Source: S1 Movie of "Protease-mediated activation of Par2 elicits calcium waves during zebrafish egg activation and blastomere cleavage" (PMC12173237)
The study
The authors use living zebrafish eggs and early embryos, with inhibitors, mutants and injections, to test what controls intracellular calcium during egg activation and early cleavage. Zebrafish eggs can be activated by contact with water or medium, without sperm.

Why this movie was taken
It is part of the baseline description of otherwise wild-type eggs. Eggs from a Tg(actb2:GCaMP6s) female carry the maternally deposited calcium sensor GCaMP6s (brighter when calcium rises). Fluorescence is shown in pseudo-colour; the colour bar runs from 1160 (dark blue, low) through cyan, green, yellow and red to 5948 (white, high). Left panel, "Fertilised": egg activated by in vitro fertilization with sperm. Right panel, "Unfertilised Activated": egg activated in sperm-free E2 medium only. Each panel has its own clock, with zero at activation: both start at -71 s; the left ends at 425 s and the right at 404 s. There are 82 frames, about 6 s apart. Scale bar 100 µm.

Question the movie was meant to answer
What does calcium do in the egg before and after activation, when and where, and how do eggs activated with and without sperm compare?

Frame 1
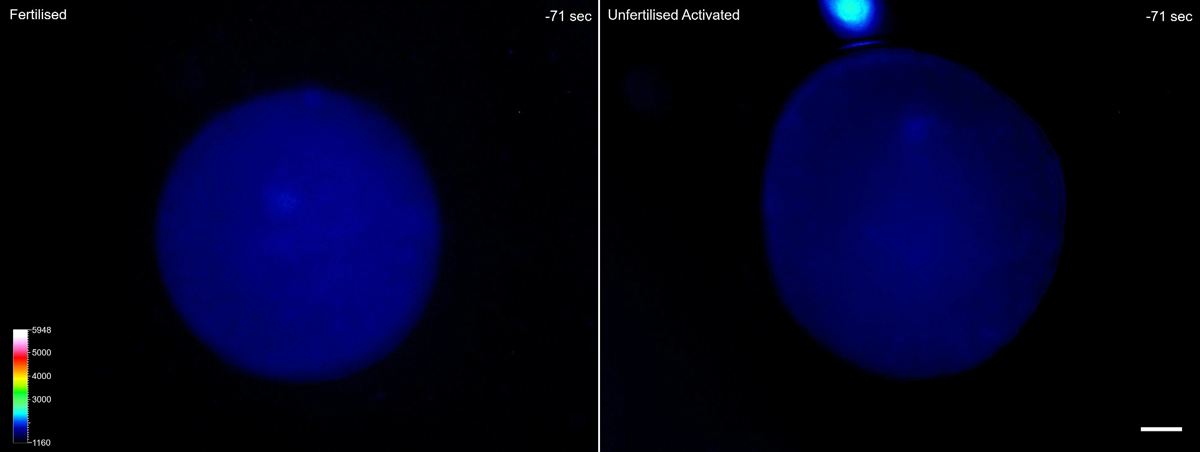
Each panel holds one mature zebrafish egg, a single large cell in which a thin layer of cytoplasm surrounds the yolk mass; maturation has usually already gathered a small yolk-free cap at the animal pole (PMC10284390). From other work, such eggs wait in metaphase of meiosis II, with cortical granules docked beneath the plasma membrane and calcium stored largely in the endoplasmic reticulum. Activation releases calcium into the cytoplasm. That rise drives granule exocytosis, which helps lift the chorion, and it promotes exit from meiosis; more cytoplasm later streams to the animal pole and enlarges the blastodisc. Fish sperm enter through the micropyle, a single channel in the chorion at the animal pole, but zebrafish eggs can also start this programme on contact with water. The comparison therefore asks whether sperm change where calcium rises, how it spreads or how long it lasts.

Both eggs are still quiescent, 71 s before activation, so the "Fertilised" label anticipates what follows. Maternal GCaMP6s reports low calcium throughout, near the bottom of the scale, with no wave. The sperm-free egg has a faint cortical rim along one side. Each egg also has one clear brighter patch on its face, and the fertilised egg a fainter spot at its margin; these could be locally higher calcium or simply more sensor-containing cytoplasm, which a single frame cannot separate. The much brighter body beside the sperm-free egg lies outside it and does not report that egg's calcium.

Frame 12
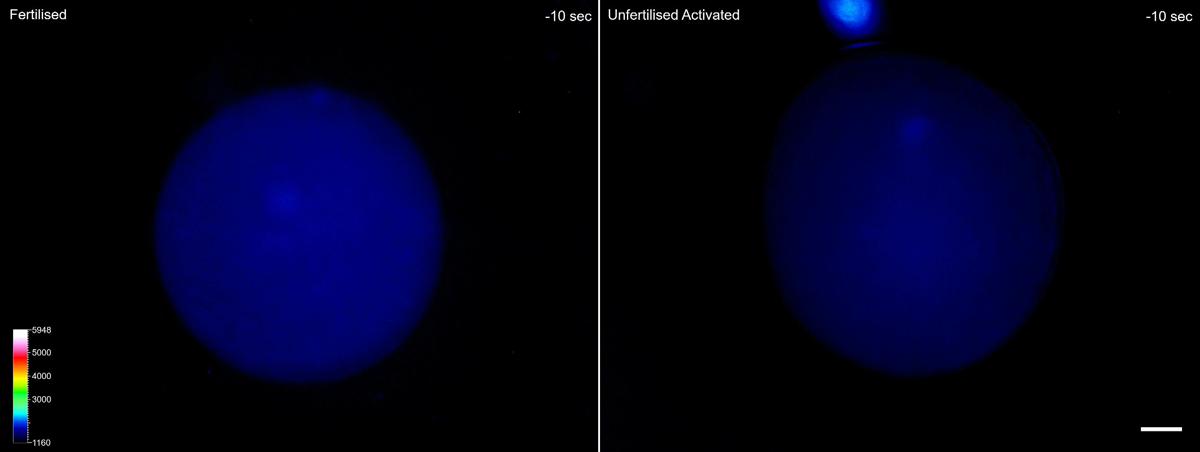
Both eggs stay in the quiescent, pre-activation state up to 10 s before activation. GCaMP6s reports low calcium throughout, with no wave, flash or building rise at any site. Release therefore does not appear to be preceded by a visible slow ramp; probably the stores remain closed until a trigger opens their channels, though small local releases could escape detection at this magnification.

The brighter patch on each egg's face holds its place for the whole minute, which argues against a brief calcium puff and fits a standing feature, such as locally thicker, sensor-rich cytoplasm or a steady local calcium difference.

The one change is a loss of signal. The sperm-free egg's cortical rim mostly fades within about 20 s, its periphery then dims slightly further, and the fertilised egg also dims a little. A rim that fades faster than the rest could be calcium settling after handling, but bleaching probably contributes to the general dimming, since the body outside the egg loses roughly a fifth of its signal over the same minute.

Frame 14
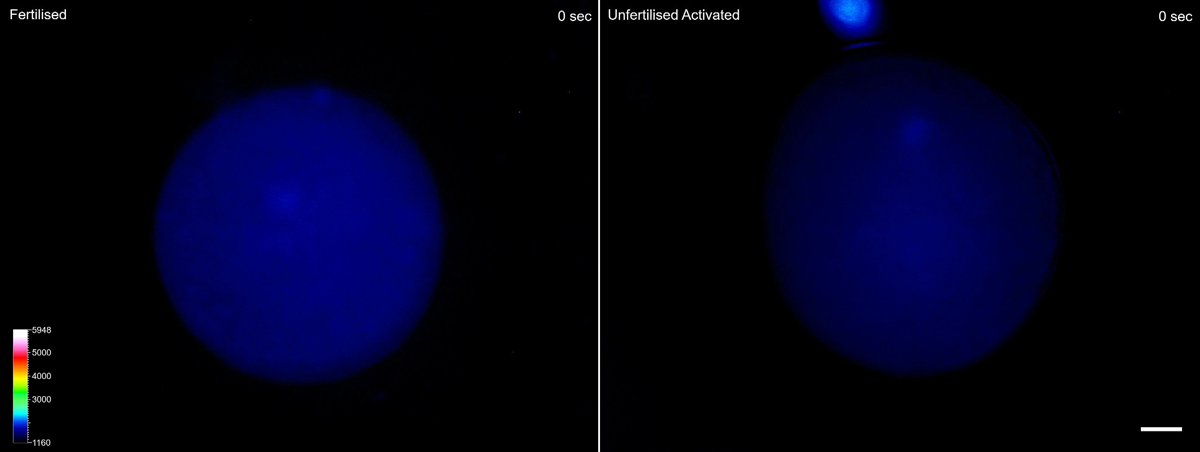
Neither egg has visibly changed by its time zero. GCaMP6s still reports low calcium throughout, with no focus, wave or cortical band in either egg, and each small brighter patch holds its place and strength. If zero marks contact with sperm or E2 medium, that contact does not produce an immediate calcium rise large enough to see at this sampling of about one frame every 5 to 6 s. If zero was instead set at the last quiet frame, release should begin within the next few seconds.

A short lag would make sense for either trigger. The signal, from sperm or from the medium, probably has to reach the egg and build up enough messenger, such as IP3, to open store channels, after which released calcium could promote further release. These frames do not test that route. They do give matched resting baselines, so any later difference in onset or starting site can be read against them.

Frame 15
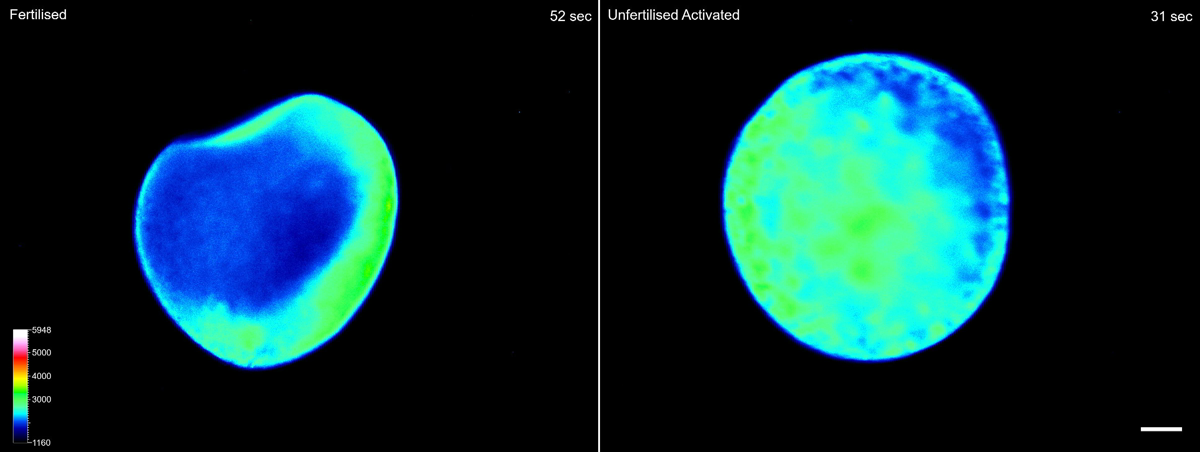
Both eggs have now released calcium and begun activation, so sperm are not needed to trigger the rise. The record skips from 0 to 52 s in the fertilised egg and to 31 s in the sperm-free egg, so release began unseen; GCaMP6s has climbed from near baseline to roughly the middle of the scale in both.

In the fertilised egg, high calcium fills a peripheral band, broad on two adjoining sides and with a fairly sharp inner edge, while the facing centre is only slightly above rest. This fits a regenerative cortical wave still crossing the surface, in which released calcium probably helps open neighbouring ER channels. Thick cytoplasm seen edge-on could exaggerate the band.

The sperm-free egg is already high across about nine-tenths of its visible face, leaving one ragged low sector. Its mottled pattern suggests patchy cortical release, possibly from several foci. Neither origin, direction nor lag is resolved, and both eggs have shifted, so the standing patches cannot be tied to a start site.

Both outlines have shrunk, the fertilised egg's by about a tenth in diameter and the sperm-free egg's by about a twentieth, and the fertilised egg is indented. Cortical contraction could do this, though handling, fluid flow or rotation could too. Sperm-free eggs in this study's other movies are also misshapen early, so the indentation need not involve sperm.

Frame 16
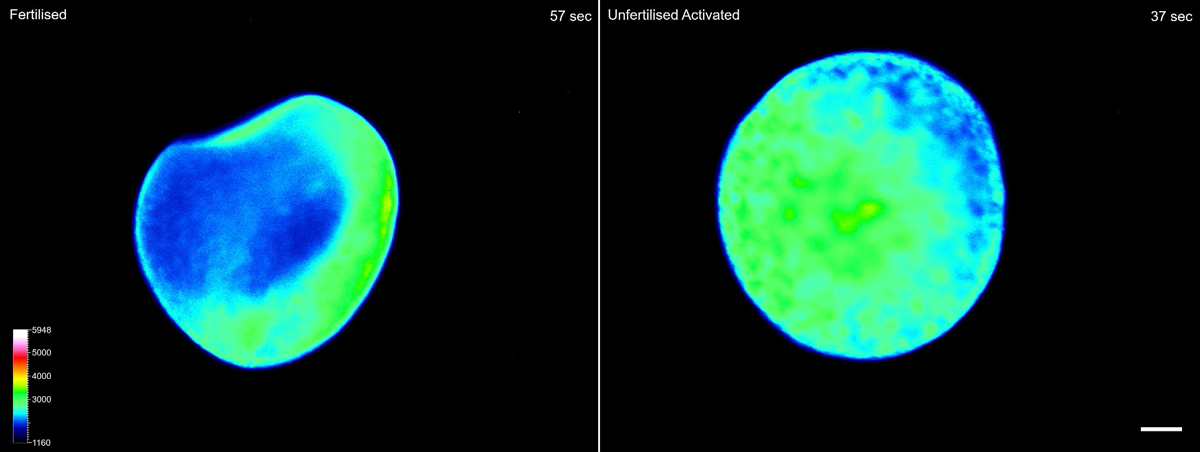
Calcium release is still spreading and deepening in both eggs. In the fertilised egg, the inner edge of the high-calcium band advances over the low central region, mainly from two adjoining sides, by roughly 35–40 µm in about 5–6 s. This supports a travelling wave, since thick cytoplasm seen edge-on would not move inward by itself. The apparent speed, around 6–7 µm/s, is of the order of the cortical calcium wave in frog eggs (8.9 µm/s, PMC8446563), where released calcium helps trigger release from neighbouring stores. GCaMP6s also climbs within the band, so regions behind the front have not yet peaked, and it edges up in the centre ahead of the front. The indentation barely changes.

In the sperm-free egg, calcium rises across most of the visible face and the remaining low sector shrinks unevenly to about a third of its area. Small foci strengthen, most clearly near the centre of the face. They are probably sites of stronger release or sensor-rich cytoplasm, and need not be where activation began.

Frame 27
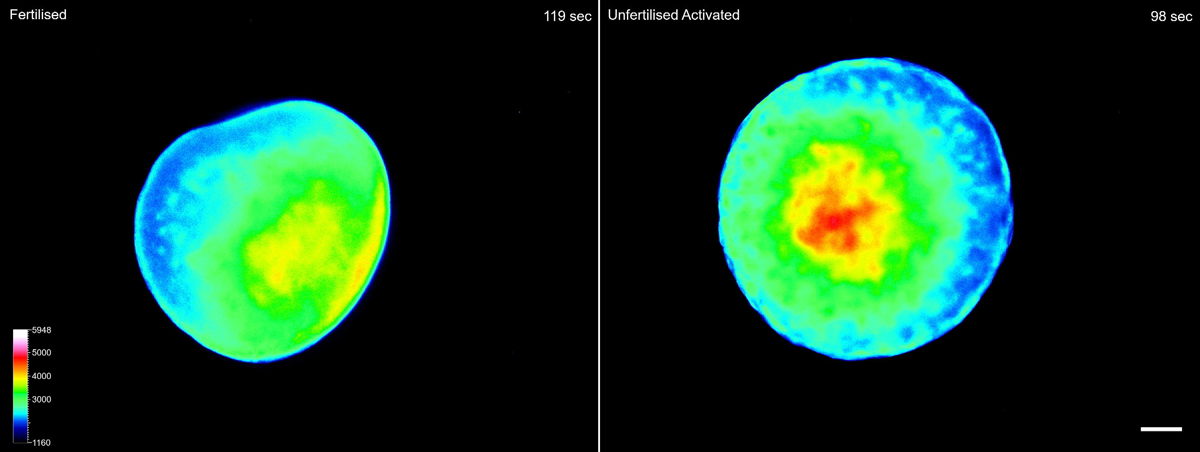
Both eggs move from spreading the calcium rise to sustaining it in one broad region. In the fertilised egg the wave sweeps the low centre by about 80 s, but slows and weakens toward the far side, where small separate foci appear ahead of it, either local store release or islands of sensor-rich cytoplasm lighting up. Calcium then climbs more slowly behind the front, in a patch on the face and, until about 100 s, along the nearby margin.

In the sperm-free egg, the central foci strengthen and merge within about 20 s, then intensify more gradually to a near-plateau, while much of the periphery dims. The low sector fills furthest by about 48 s, never completely, and then deepens again. Falling peripheral calcium probably reflects pumping back into stores or out of the cell; continued release or sensor-rich cytoplasm gathering could sustain the centre. That could be the animal pole, but orientation is unproven.

The sperm-free centre is the higher of the two by now, but one egg each, with different views and sensor loads, cannot assign that to sperm. The fertilised egg's indentation is relaxing, while the sperm-free egg's smooth margin begins to pucker.

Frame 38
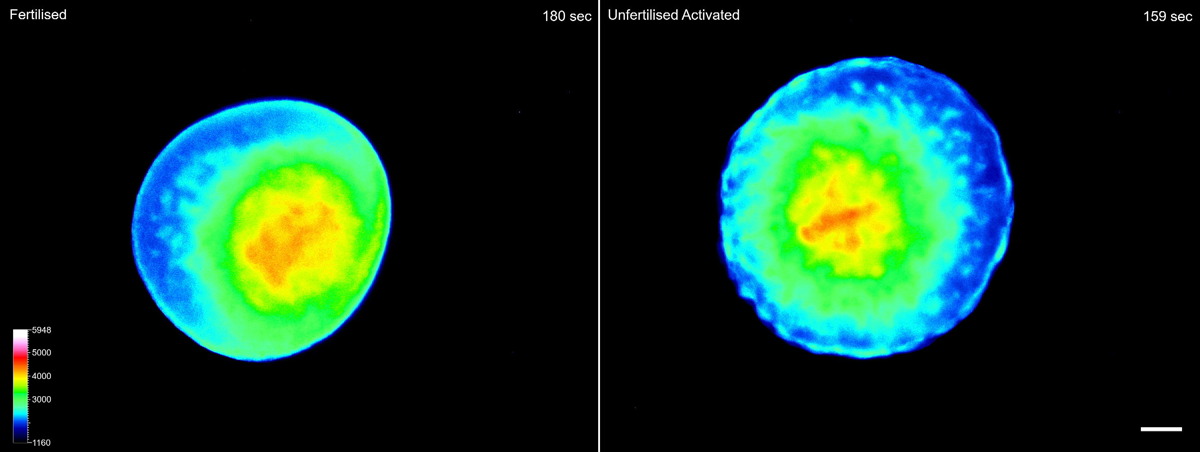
Both eggs now hold high calcium in one central domain while the rest of the cortex recovers, but they are in different phases. In the sperm-free egg, the central GCaMP6s signal peaks around 100 s, then slowly declines, its highest part narrowing to a small ridge by 159 s. Removal, by pumping into stores or out of the cell, probably now outpaces release there. In the fertilised egg, the central domain keeps rising until about 180 s, becoming larger and rounder, while the nearby margin and far periphery fall. Continued release could drive this, as could inflow of sensor-rich cytoplasm; one egg each cannot credit sperm for the delay.

The fertilised egg's far-side foci persist, largely in place, so they are more likely standing cytoplasmic islands than brief local releases.

The fertilised egg rounds up smoothly as its indentation disappears. The sperm-free egg's margin becomes scalloped, fully by about 120 s, with streaks pointing inward; much of its peripheral pattern is drawn inward by up to about 10 µm while the outline hardly changes. Cortical contraction or granule exocytosis could do this, neither resolved here.

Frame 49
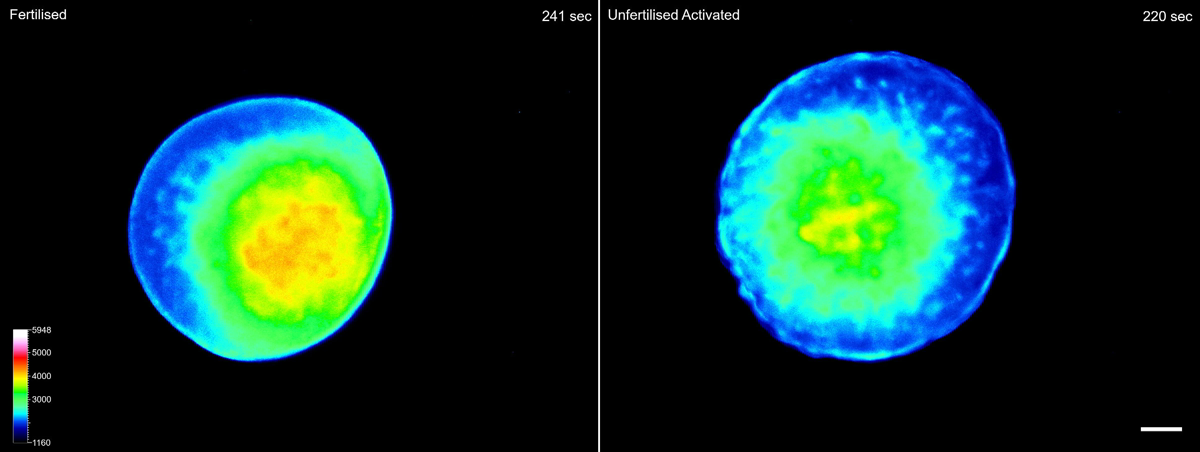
The two eggs are now clearly in different phases: calcium is being cleared throughout the sperm-free egg, while the fertilised egg holds a central plateau. In the sperm-free egg, GCaMP6s falls steadily and the ridge is the last part to stay high. Its ridge, outer islands and streaks mostly keep their places as they dim. This favours calcium removal in place, probably by pumps in the ER and plasma membrane, over cytoplasm flowing away. It also suggests that the fixed pattern partly reflects sensor-rich cytoplasm. Small low spots become clear beside the ridge, possibly inclusions that exclude the sensor. The scalloped margin largely persists, so whatever puckered the cortex has not simply reversed.

In the fertilised egg, the central peak stops climbing and its highest signal spreads more evenly across the domain, while the far periphery dims slightly. Release and removal may be nearly balanced there, or inflowing sensor-rich cytoplasm may offset falling calcium. The slower decline could reflect sperm, egg variation or viewing angle.

Both outlines widen by about 2% in diameter, as if the cortex is relaxing or the egg is flattening or swelling.

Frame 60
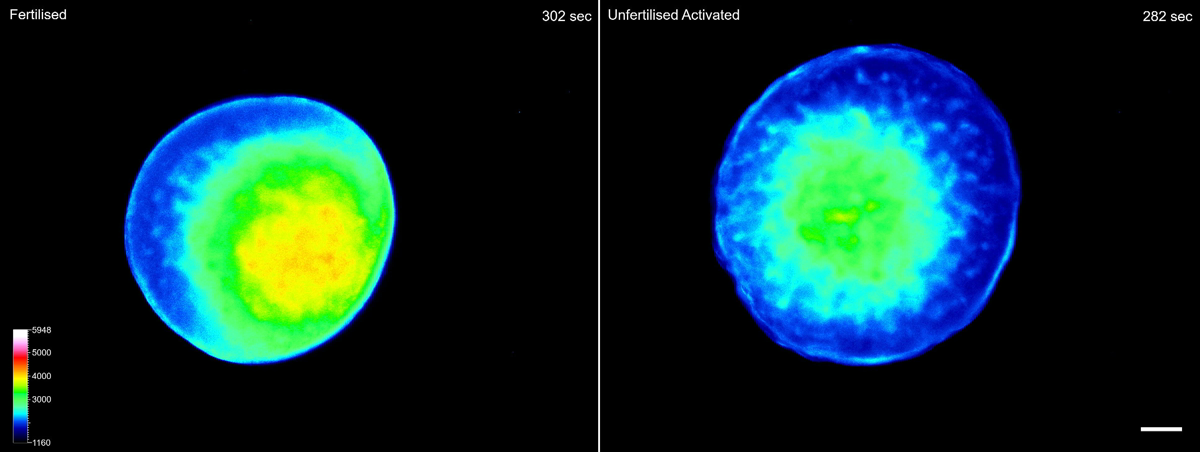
Both eggs are now in recovery. The fertilised egg's central plateau gives way to a slow decline, so removal probably now slightly exceeds release there too. GCaMP6s falls modestly at the peak while the domain's outer borders hardly move, with no obvious inward contraction of the domain.

In the sperm-free egg, clearance continues: the ridge narrows and breaks into a few remnants without moving, and the periphery dims further. The low spots beside it stay in the same places and remain about a tenth or more below their surroundings as everything falls. That fits inclusions that exclude the sensor, such as yolk, better than a passing dip in calcium, though neither is identified. Bleaching may add to both declines.

No second wave starts in either egg, so this movie so far shows one prolonged rise with or without sperm, unlike the repeated oscillations known from mammalian eggs.

Both outlines widen by a further 2–3%, and surface features in the sperm-free egg mostly spread outward with the margin, which stays scalloped. Cortical relaxation or flattening could explain this; volume is not measured.

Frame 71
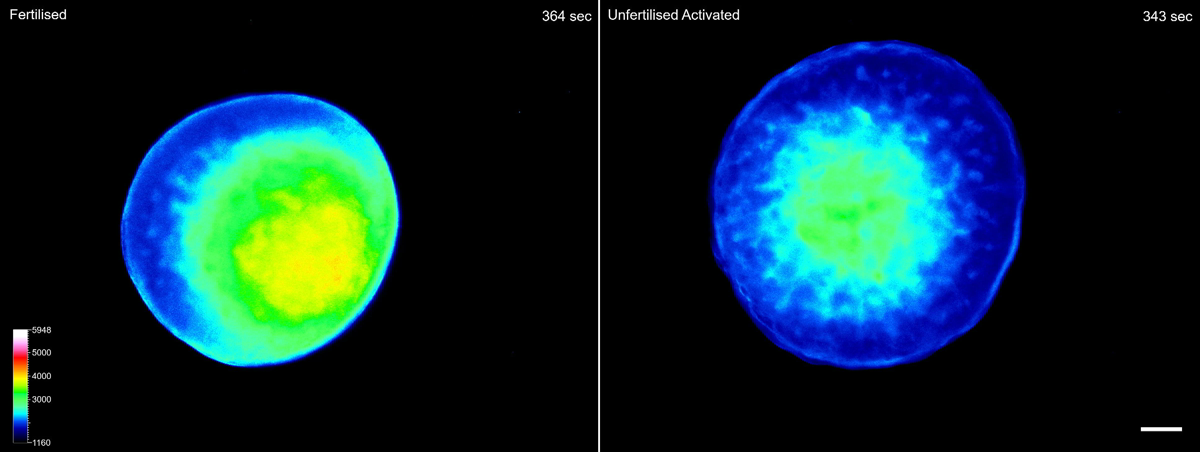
Both eggs continue to recover slowly, with no renewed release, and calcium falls in place rather than along a retreating wave. In the sperm-free egg, GCaMP6s drops gradually across the face until the last ridge remnants are nearly level with the surrounding centre. The central domain's apparent edge moves inward, but the outer islands keep their places as they dim, which again favours removal by pumps over cytoplasm flowing inward.

The fertilised egg loses its highest central signal and the plateau shrinks a little, mostly on one side, while its outer borders stay put. Its centre remains higher than the sperm-free egg's, and neither centre is back at rest. Lingering calcium could explain that, as could thicker, sensor-rich cytoplasm where a blastodisc might form, though no blastodisc is visible.

Both outlines widen another 2–3% along both axes, so rounding alone is unlikely. Flattening or swelling is possible, and the accompanying thinning of cytoplasm might add slightly to the dimming, as might bleaching.

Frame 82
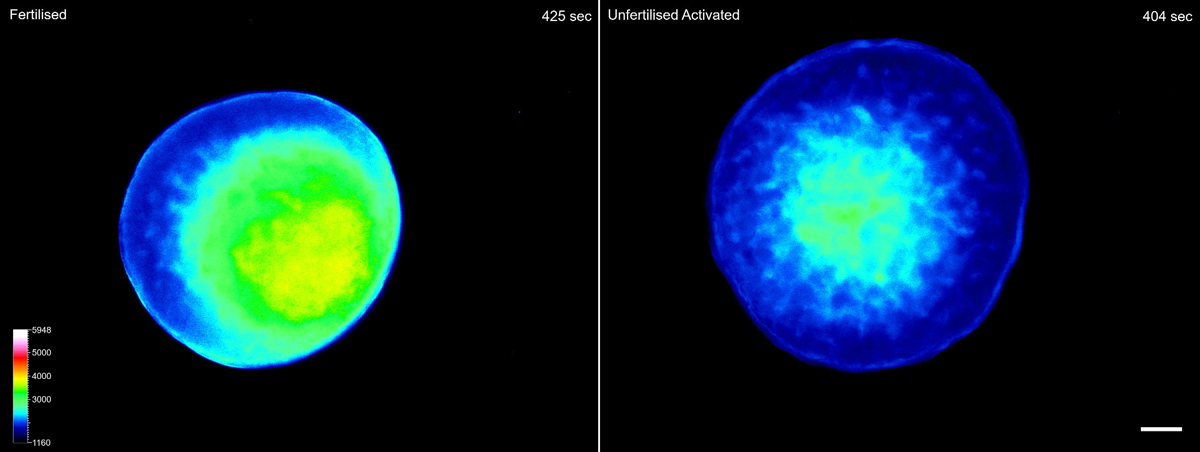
Both eggs end the movie still recovering from a single rise. Calcium removal probably continues to outpace release, with no new wave or flash. In the sperm-free egg, GCaMP6s falls slowly across face and periphery, while the last ridge remnants and outer islands dim in place. The fertilised egg declines less: its central plateau loses a little height, but its borders barely move.

A small round low spot beside the sperm-free egg's ridge still holds its position and its contrast, again compatible with an inclusion that excludes the sensor; the colour scale may exaggerate its contrast.

Both outlines widen more slowly, by about 1.5%, again compatible with flattening or swelling. Neither centre has returned to rest, whether from lingering calcium or gathered, sensor-rich cytoplasm; no blastodisc is discernible.

Overall, sperm are dispensable for a large, minutes-long calcium rise that becomes centrally concentrated. The fertilised egg's later peak and slower recovery cannot be credited to sperm from one egg each.

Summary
The mature egg keeps cytoplasmic calcium low until a trigger opens its stores, probably mainly the ER. Released calcium can then promote further release, while pumps restore the low level. From other work, this rise drives cortical granule exocytosis (PMC8446563) and meiotic exit; neither is resolved here.

Both eggs stay quiet from -71 s to time zero. The onset is not recorded: the next frames are at 52 s (fertilised) and 31 s (sperm-free). By 52 s, the fertilised egg has a sharp-edged peripheral band of high calcium, which crosses the low centre by about 80 s and weakens toward the far side. By 31 s, most of the sperm-free egg's visible face is already high in a mottled pattern. Calcium then concentrates in one broad domain in each egg as much of the periphery falls. The sperm-free domain peaks near 100 s and declines steadily. The fertilised domain rises until about 180 s, holds a plateau to about 241 s, then declines slowly. Neither centre returns to rest, and no second wave appears by 425 s and 404 s.

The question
The movie answers partly. Before activation, calcium is low throughout both eggs (-71 to 0 s). Afterwards, one large rise spreads across the egg (seen from 31/52 s to about 80 s), becomes centrally concentrated (98–180 s) and recovers slowly (to 425 and 404 s). The sperm-free egg does all this, so sperm are not required for a large, prolonged rise or its central domain.

The eggs differ in the timing and height of the peak and in recovery (119/98 s, 302/282 s), but one egg each, viewed differently, cannot credit sperm. Other wild-type eggs activated in E2 in this study's movies recover at very different rates, one still high beyond 500 s, so egg variation could account for it. A travelling front is clear only in the fertilised egg here (52–80 s), but fronts cross other E2-activated eggs, so the sperm-free egg's was probably missed in the unrecorded first 31 s. Zebrafish waves are reported to run from the animal to the vegetal pole (PMC8446563); start sites, poles and the calcium source remain unresolved here.

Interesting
1. The central domain outlasts the wave, while outlying islands dim in place. Continued local release or sensor-rich cytoplasm, perhaps at the animal pole, could explain it. Falling calcium is likely; how much of the pattern is calcium is uncertain. Ratio GCaMP6s to an inert co-expressed fluorescent protein, in eggs oriented by the micropyle.

2. Each egg has a sector where the rise stays weak: the fertilised egg's far side and the sperm-free egg's low sector. Store density or channel sensitivity may vary across the cortex. The weak response is clear, the cause speculative. Map ER and IP3 receptors, then uncage IP3 on opposite sides.

3. Both eggs look smaller soon after activation than at -71 s, then widen by about 9% in diameter from about 120–160 s onward; the sperm-free egg regains or slightly passes its starting size, while the fertilised egg stays somewhat smaller. The fertilised egg also indents and rounds up; the sperm-free egg's margin puckers by 120 s and stays scalloped. Cortical contraction then relaxation may explain this, though rotation, flattening or swelling could mimic it. Confidence is moderate to low. Measure volume in three dimensions, with and without myosin inhibition.

